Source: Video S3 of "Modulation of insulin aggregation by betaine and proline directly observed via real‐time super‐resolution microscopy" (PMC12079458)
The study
The authors let human insulin aggregate in vitro (no cells; low pH, 45 °C, no shaking) with or without the small ligands betaine or proline, and follow single aggregates by REPLOM, a real-time super-resolution method.

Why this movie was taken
It is an example of one aggregate with 500 mM betaine. About 1 in 10,000 insulin molecules carries Alexa Fluor 647; binding events are localised by TIRF microscopy on poly-L-lysine coated glass and accumulate over time. The sample was pre-incubated for hours, so recording does not start at mixing. The display is computed, not raw fluorescence. Top left: points, apparently localisations; top middle: a thin line network; top right: a yellow mask on purple; bottom: size against frame. The paper does not explain these panels. Acquisition was 30 ms exposure with a 30 s wait per frame; no clock is printed. Top axes are unlabelled, probably nm; the size axis says pixels (×1e7).

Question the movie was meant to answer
How do the shape and covered area of a single insulin aggregate change over time with betaine present?

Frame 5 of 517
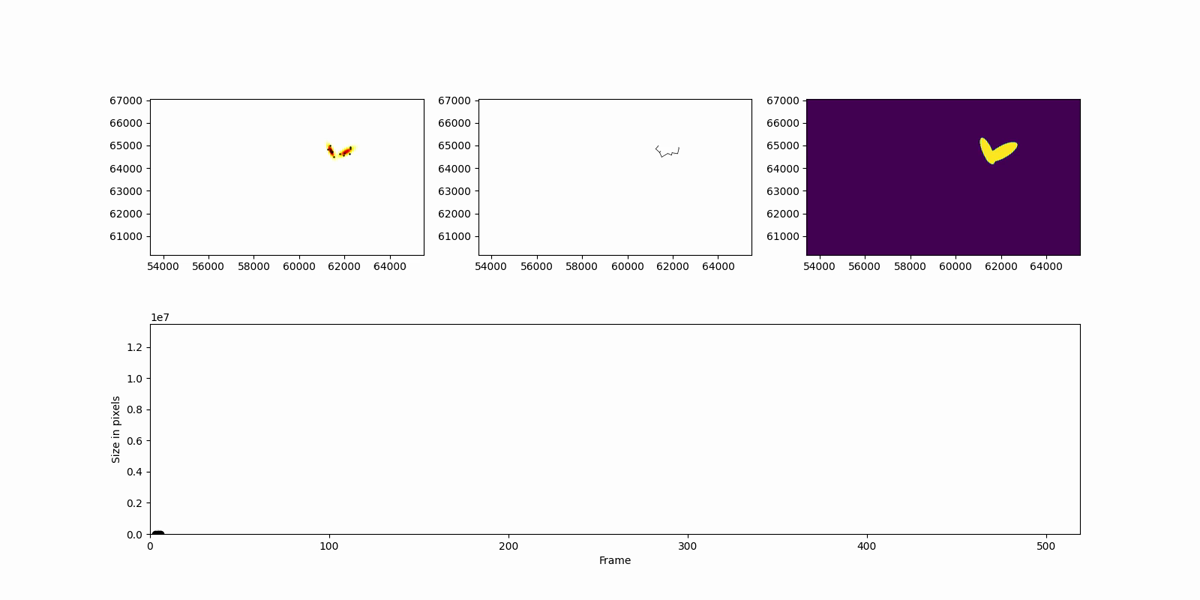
Human insulin is assembling here without cells. At low pH and 45 °C, insulin is known to shift toward monomers that partly unfold and stack into cross-β amyloid. A slow nucleation step gives way to elongation as fibril ends template incoming molecules, and existing fibrils can branch or seed new ones on their surfaces, sometimes building radial spherulites. Betaine, an osmolyte largely excluded from protein surfaces, can favour compact insulin; in stirred insulin at pH 2 and 37 °C it lowered the amount of fibril without delaying its onset (PMC4663473). The experiment asks how one aggregate's shape and covered area develop with 500 mM betaine present.

At this point the aggregate is small, or only its first parts have been detected. Labelled insulin has been localised in two short neighbouring clusters, which the mask joins into a V about 1.6 µm across, already covering about 0.9 µm² (the opening blank plot labels size in nm²; the trace still reads near zero because it trails the mask by about a frame). The two arms could be fibril segments diverging from a shared nucleus, or two aggregates lying close together; so few points cannot decide. Because only about 1 in 10,000 molecules is labelled and recording began hours after mixing, unlabelled amyloid may already be there, so early gains could partly reflect accumulating detections rather than new growth.

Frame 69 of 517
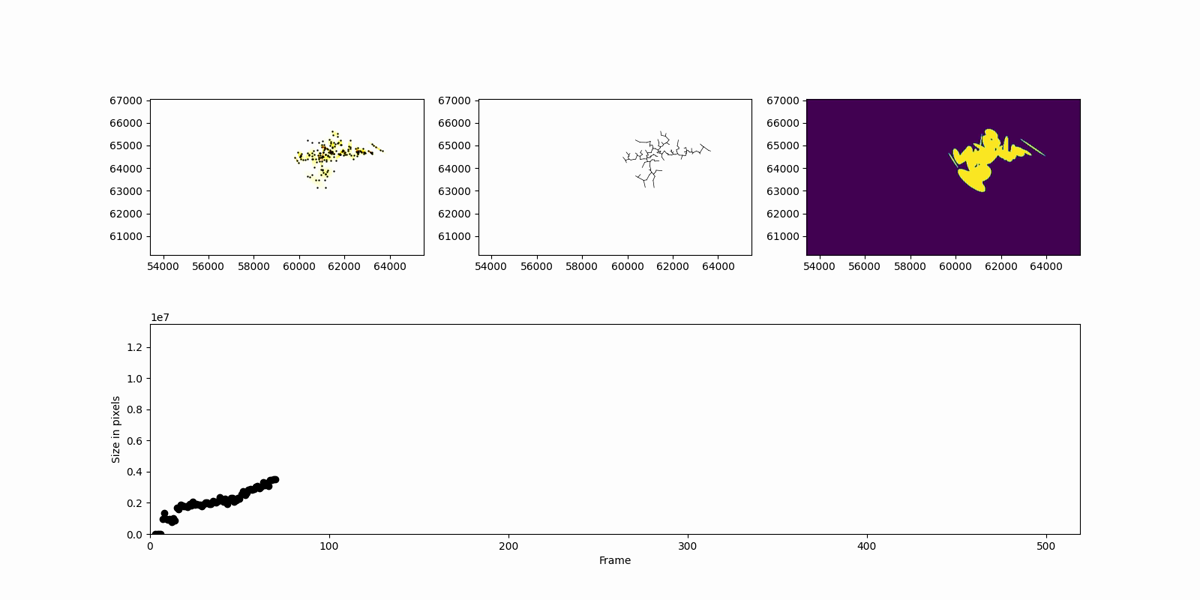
The insulin aggregate is spreading unevenly, adding material on some sides while others stay put. Over roughly half an hour, its covered area climbs from about 0.9 to 3.5 million nm². The largest early step comes within a single 30 s interval, at frame 13, when about a dozen labelled molecules appear together and turn the two clusters into a strip nearly 3 µm long with a side arm. Fibril elongation could hardly do that in one step. In the published form of this analysis, detections join the aggregate only once they link to it over gaps of up to about 400 nm (PMC9392779), so existing amyloid beside the clusters was probably connected rather than newly built.

The area then creeps up until about frame 48, while a new arm extends on one flank. After that it rises more than three times faster as that arm fills in and the strip lengthens at one end; the opposite tip hardly advances after frame 16. Such localised gain fits a few active fibril ends, with branching or surface seeding creating new ones, though a neighbouring fibril could also have joined. The original two clusters now lie within one continuous body, favouring a single aggregate. Betaine's contribution cannot be judged without a control.

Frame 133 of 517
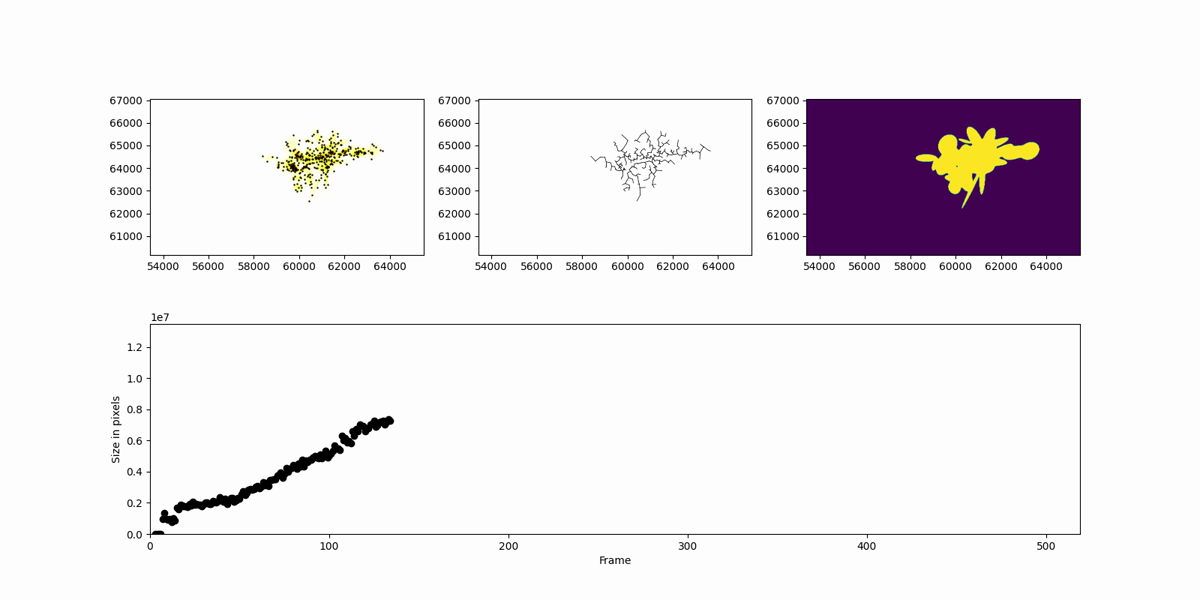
The insulin aggregate keeps growing lopsidedly, roughly doubling its covered area from 3.5 to about 7.2 million nm² over about 32 minutes. The side opposite the stalled tip advances about 1.5 µm, mostly by frame 101. The lower flank broadens and fills in, while the stalled tip and the opposite flank barely move.

Labelled insulin also accumulates within the body, with a dense patch about half a micrometre across packing in near the advancing side from about frame 97. In this method a label normally bleaches within about one frame of binding (PMC9392779), so most of these are probably separate binding events, through branching or surface seeding between fibrils; labelled insulin landing on older, unlabelled amyloid would look similar. About half of the new detections fall beyond the earlier outline, which favours real outward growth.

Area rises almost steadily to about frame 105, as expected if a limited set of growth sites stays active; multiplying sites should accelerate it. The jumps around frames 106–113 need not mean faster assembly, because the mask redraws its lobes, and near the stalled tip it thickens without matching new detections. Gain then slows, too briefly to call exhaustion.

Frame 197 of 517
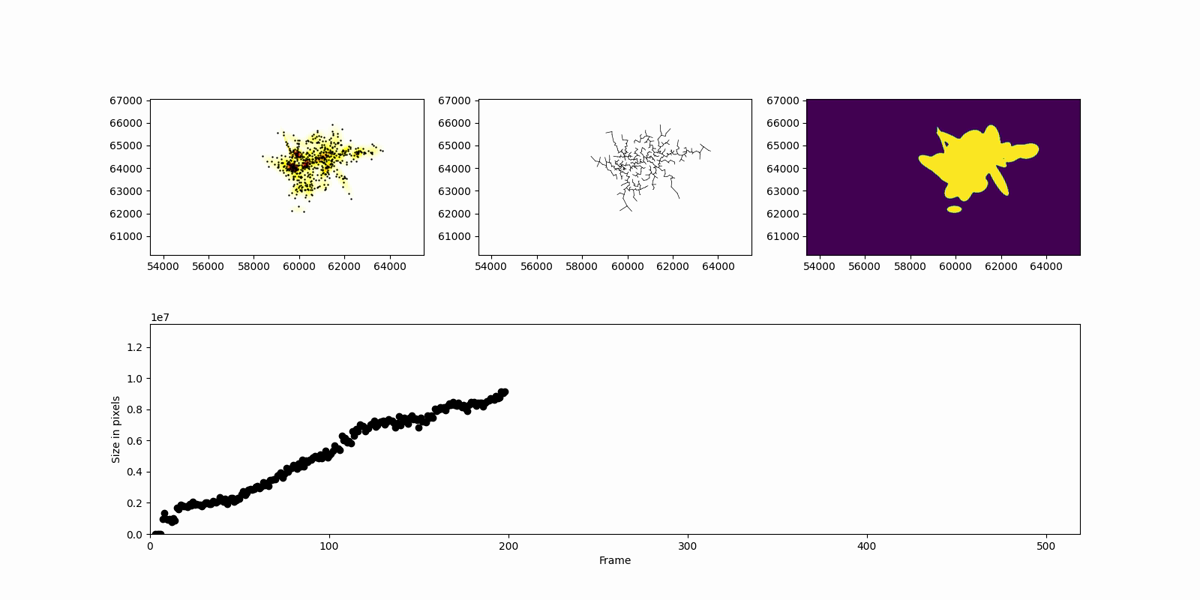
The insulin aggregate is now growing about half as fast, and sideways rather than lengthwise: covered area rises from about 7.3 to 9.1 million in 32 minutes. Both ends of its long axis have stalled, including the side that advanced earlier, while labelled insulin appears beyond the old outline on the flanks. By frame 165 there is a new patch off the lower flank and an extension on the upper one. The patch lengthens outward by frame 186, and another small outpost follows by frame 197.

Area is nearly flat until about frame 155, steps up, pauses, then climbs again from about frame 187, which argues against monomer exhaustion. Probably a few new branches or surface-seeded fibrils start intermittently, though sparse labelling makes gains look stepped. The outposts could be branches with unlabelled stems, or small neighbours; the first is later bridged to the body.

Detections also pack into the dense core, perhaps as fibrils thicken or overlap, which covered area would miss.

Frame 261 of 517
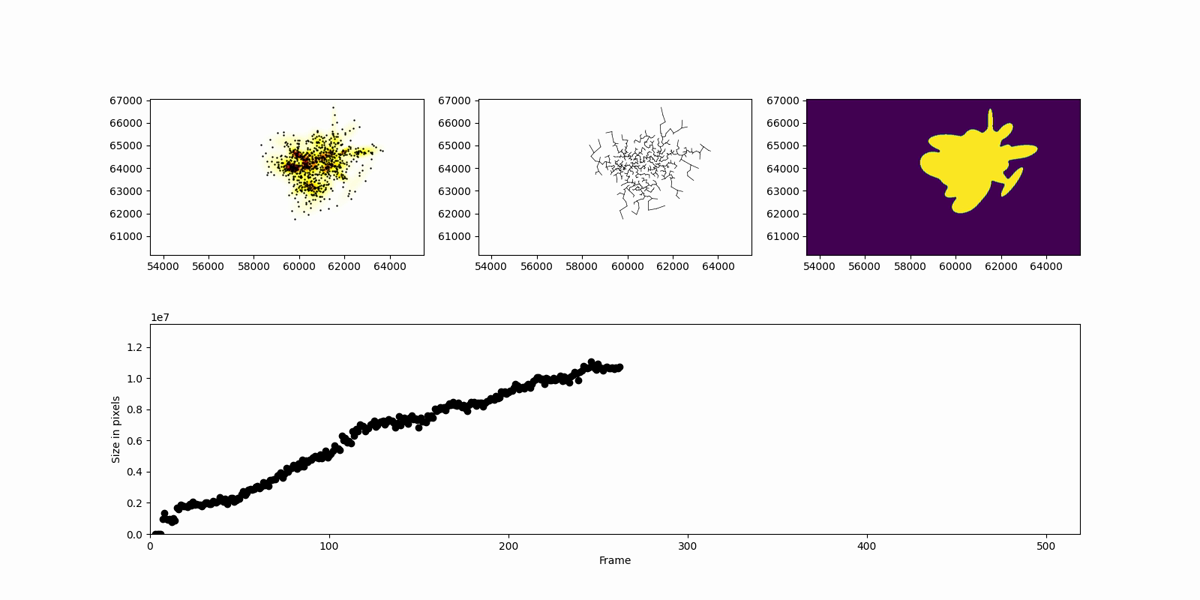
The insulin aggregate keeps widening across its long axis, making it less elongated. Covered area rises from 9.1 to about 10.7 million in 32 minutes, nearly the previous rate, so free insulin still appears available. Both long-axis ends remain stalled, while the upper flank reaches out to new detections by frame 240 and farther by frame 261. Its newest tip rests on very few molecules.

The lower outpost becomes joined to the body as labelled insulin fills the gap, favouring a branch with an initially undetected stem, though a neighbour growing into contact remains possible. Between that lobe and the stalled tip, scattered detections appear around frames 240–250. A second dense patch also forms in the lower body by frame 229, probably where fibrils branch, thicken or overlap.

Area climbs until about frame 217, pauses, rises again around frames 237–246, then levels off. Intermittent branching or surface seeding could explain this, but sparse labelling and mask redrawing also contribute. The more even outline is compatible with spherulite-like growth, without establishing it.

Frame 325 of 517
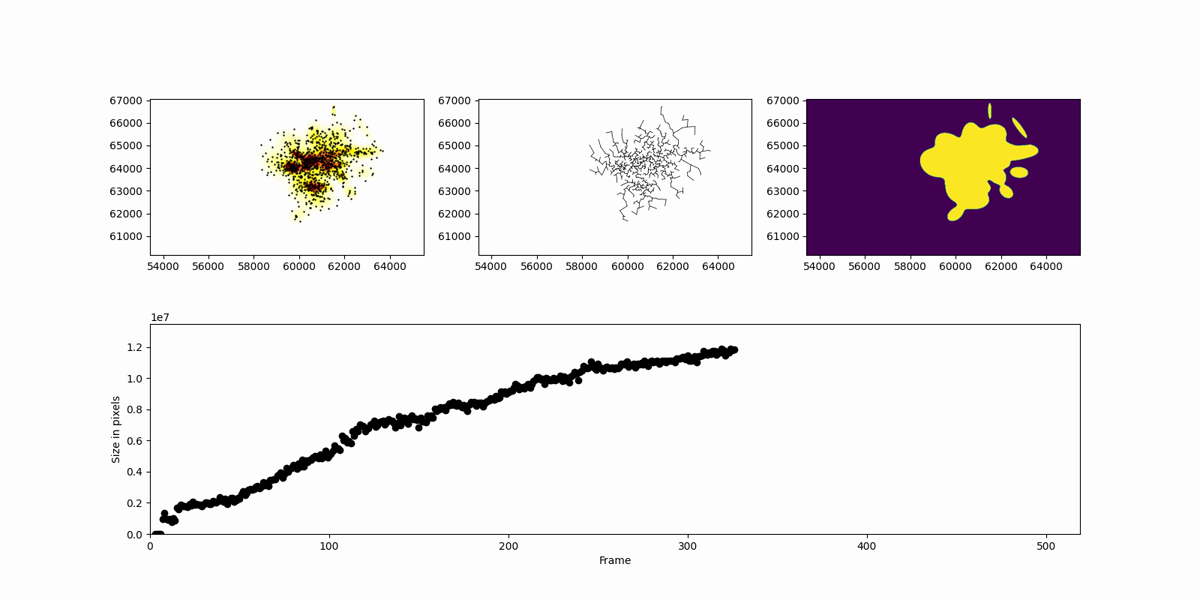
The insulin aggregate is now filling in more than spreading. Covered area rises from about 10.7 to 11.7 million nm² in 32 minutes, slower than before, yet labelled insulin arrives about as often as at any time so far, some 200 separable detections in this interval. Fewer than one in ten falls beyond the earlier outline. Dense patches along the long axis merge into a band about 2 µm long, and the lower patch intensifies.

Because binding continues while spread slows, monomer depletion is unlikely to be the main cause here. Probably insulin now adds mostly inside, as fibrils branch, thicken or overlap, and fewer ends advance at the edge; growth above the thin TIRF layer could contribute. The measure itself may also lag: in the published analysis, area counts only regions above the average detection density (PMC9392779), so a denser core can leave a thin rim uncounted.

Both long-axis ends remain stalled. The clearest outward gain is a few detections between the upper tip and the stalled tip by frame 304, probably a short new branch. Area creeps up until about frame 300 and gains fastest around frames 300–314. Detached pieces at the rim come and go in the mask while their underlying detections persist, so they do not show fragmentation.

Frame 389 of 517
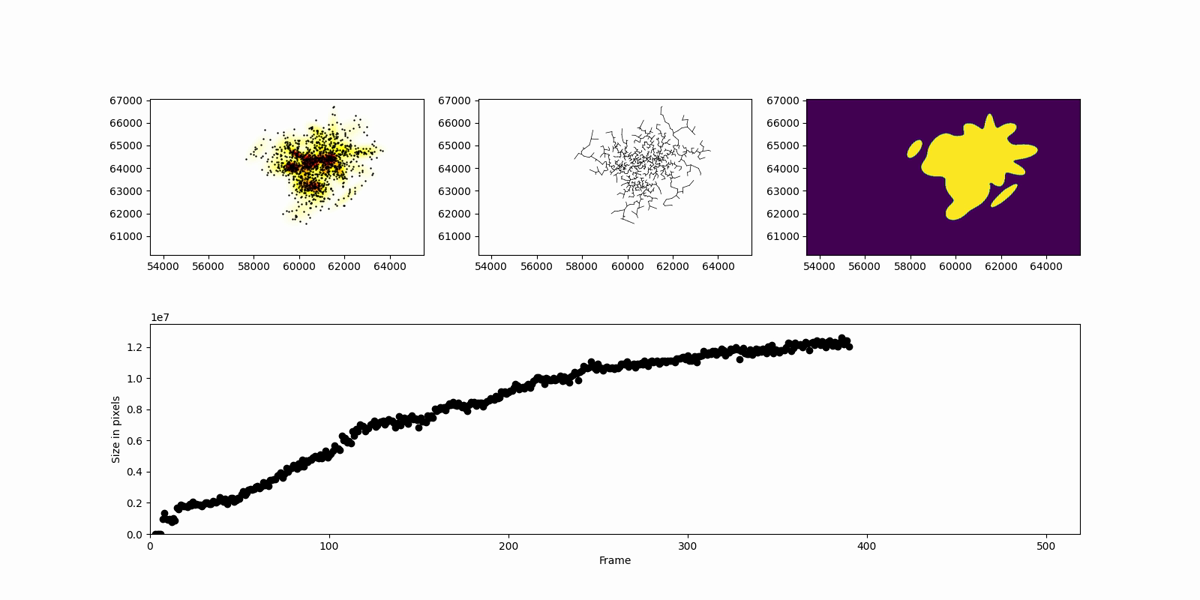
The insulin aggregate is spreading more slowly still, while its interior keeps taking up labelled insulin. Covered area gains only about 0.5 million nm² in 32 minutes, from roughly 11.7 to 12.2 million. It stays flat until about frame 345 and then creeps up, with scatter nearly as large as the gain. The central band and lower patch grow denser. Separable detections arrive about a fifth less often than in the previous half hour, and some of that drop may only be new points hiding among crowded ones. Binding therefore has not stopped; it goes mainly into thickening, overlapping or branching fibrils inside.

The edge is not wholly inactive. Between frames 338 and 346, sparse detections appear roughly 0.6 µm beyond the long-axis end that had advanced early, and they persist. They first connect through the neighbouring upper flank rather than the old end, so they may be a side branch and not a restart of that end. Others extend the rim between the lower lobe and the stalled tip by frame 357. Both probably mark occasional new branches or surface-seeded fibrils with undetected stems. Such local additions argue against complete monomer depletion, but partial depletion, fewer accessible ends or growth above the TIRF layer could explain the slowdown.

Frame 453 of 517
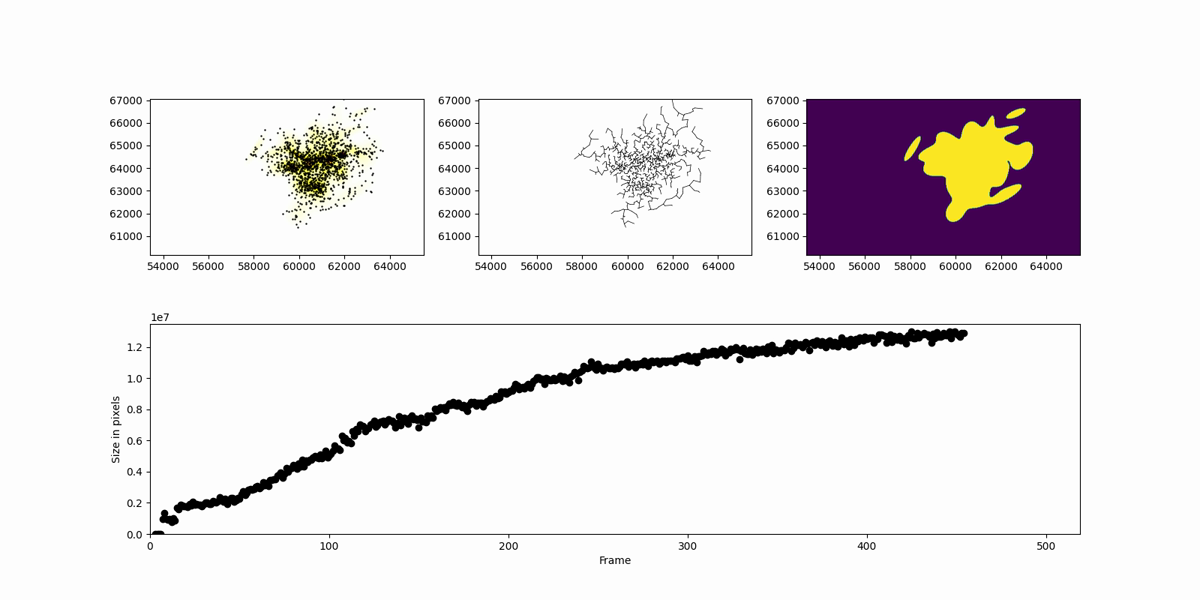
The insulin aggregate is still expanding slowly, without reaching a plateau. Covered area rises from about 12.2 to 12.7 million nm² in 32 minutes, about half of it by frame 410, with the rest barely clear of the scatter.

The main change is inside. From about frame 415, labelled insulin packs into a new compact patch, a few hundred nanometres across, at the base of the stalled tip, and by frame 453 it is among the densest parts of the aggregate. That region had taken up little for most of the recording, so binding can resume in old amyloid, probably as new fibrils seed or stack there, perhaps partly out of the image plane. The shading elsewhere fades around frame 442 while the points remain; probably it is rescaled to this densest patch, so it does not show amyloid dissolving. Accumulated localisations would hide dissociation anyway.

On the upper flank, between the upper tip and the stalled tip, a few labelled molecules appear beyond the old rim by about frame 410, and by frame 453 more extend the group outward. This is probably another branch or surface-seeded fibril with an undetected stem, though a small neighbour is possible. The network now reaches the upper limit of the display, so further growth there could go unseen. These additions suggest that free insulin remains available.

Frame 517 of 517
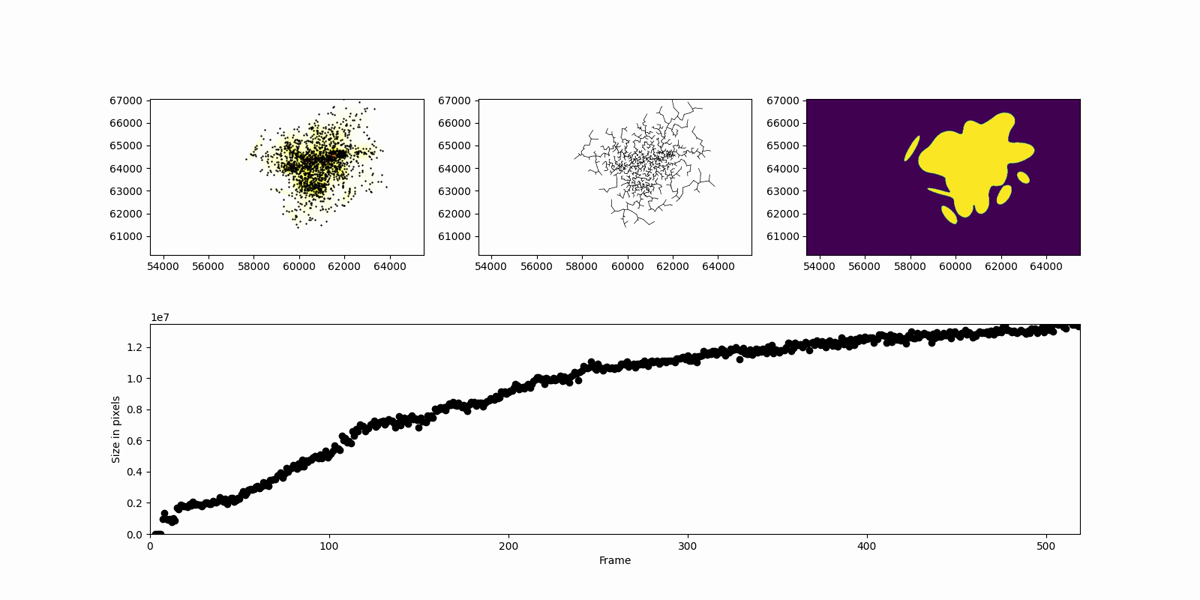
The insulin aggregate is still growing when the recording ends after about 4.3 hours, though only about a sixth as fast as at its peak. Covered area rises from about 12.7 to 13.3 million nm² in 32 minutes, mostly after about frame 490. Slightly more detections fall beyond the old outline than in the previous half hour, so edge growth has not faded out.

Labelled insulin fills in the upper flank, and the outpost there joins the body on and off from frame 496, becoming a broad lobe from about frame 506. As with the lower outpost, this favours a branch whose stem was undetected. New detections also appear beyond the rim between the lower lobe and the stalled tip, beside the lower lobe, and on the lower flank. The compact patch at the base of the stalled tip keeps packing. The lower rim breaks up only in the mask, since its detections remain.

Overall, the aggregate goes from an elongated strip, about three times as long as wide, to a broad, dense-cored body, probably through branching and surface seeding. Labelled insulin still arrives at about 70% of its peak frequency, so the sixfold slowing of spread owes more to where insulin binds, or to how area is drawn, than to monomer running out. Without a control, it cannot be attributed to betaine.

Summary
Human insulin at low pH and 45 °C is known to assemble into amyloid, as fibril ends template new molecules and fibrils branch or seed others on their surfaces. Here, sparse labelled insulin reports one aggregate over about 4.3 hours, starting after hours of incubation. At about 6.5 minutes (frame 13), two small clusters become a strip nearly 3 µm long within one frame, probably existing amyloid being linked. From about 24 to 57 minutes the aggregate expands almost steadily, mainly at one end and along its flanks, reaching about 7.2 million nm² by 66 minutes. It then widens more slowly, through intermittent additions, to 10.7 million by 130 minutes. Later, spread slows further while detections pack into dense interior patches, and rim additions continue to the end, at about 13.3 million. Spread slows about sixfold from its peak, but separable detections fall only by about 30%. Monomer depletion alone is therefore a poor explanation; binding inside the body, fewer advancing ends, growth above the TIRF layer and the density cutoff used to draw area are alternatives.

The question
With betaine present, this aggregate changes from a small, two-armed cluster (frame 5) into an elongated body (about 3 times as long as wide at frame 16, 2.2 at frame 133), then a broader one (1.4 at frame 261, 1.2 at the end) with a dense core. Covered area rises fastest between about 24 and 57 minutes, then decelerates without a clear plateau. The movie answers the descriptive question for this aggregate, but only partly: nucleation is missed, sparse detections make the edge uncertain, mask redrawing adds steps and fragments, and accumulated points hide any dissociation. In a companion movie at the same betaine concentration, another aggregate grew into a rounder body about 35 times larger, with area accelerating for most of the recording, so this shape and curve are not set by 500 mM betaine alone. Insulin without betaine also forms both anisotropic and isotropic spherulites (PMC9392779). Without a matched no-betaine movie and replicates, neither shape nor rate can be attributed to betaine.

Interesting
First, one long-axis tip barely advances after frame 16, while the opposite end grows until about frame 101. This could reflect polar fibrils or a tip pinned to glass; I am moderately sure of the asymmetry, not the cause. Two-colour sequential labelling on different coatings could test it.

Second, the interior densifies in separate local bursts: near the advancing end (about frames 97–160), in the lower body (about 165–290), and at the base of the stalled tip (from about 415). Surface seeding, thickening or out-of-plane growth could explain this; because labels bleach within about a frame in this method, repeated detection is less likely. I am confident in the bursts, unsure of the mechanism. Correlative AFM and three-dimensional localisation could separate them.

Third, outposts look detached in the mask and later join the body, below (frames 165–261) and above (frames 410–506), yet the linking network connects them as soon as they appear. They could be branches with undetected stems or close neighbours growing into contact. I moderately favour branches; denser labelling or an amyloid dye, then electron microscopy, could reveal the connections.

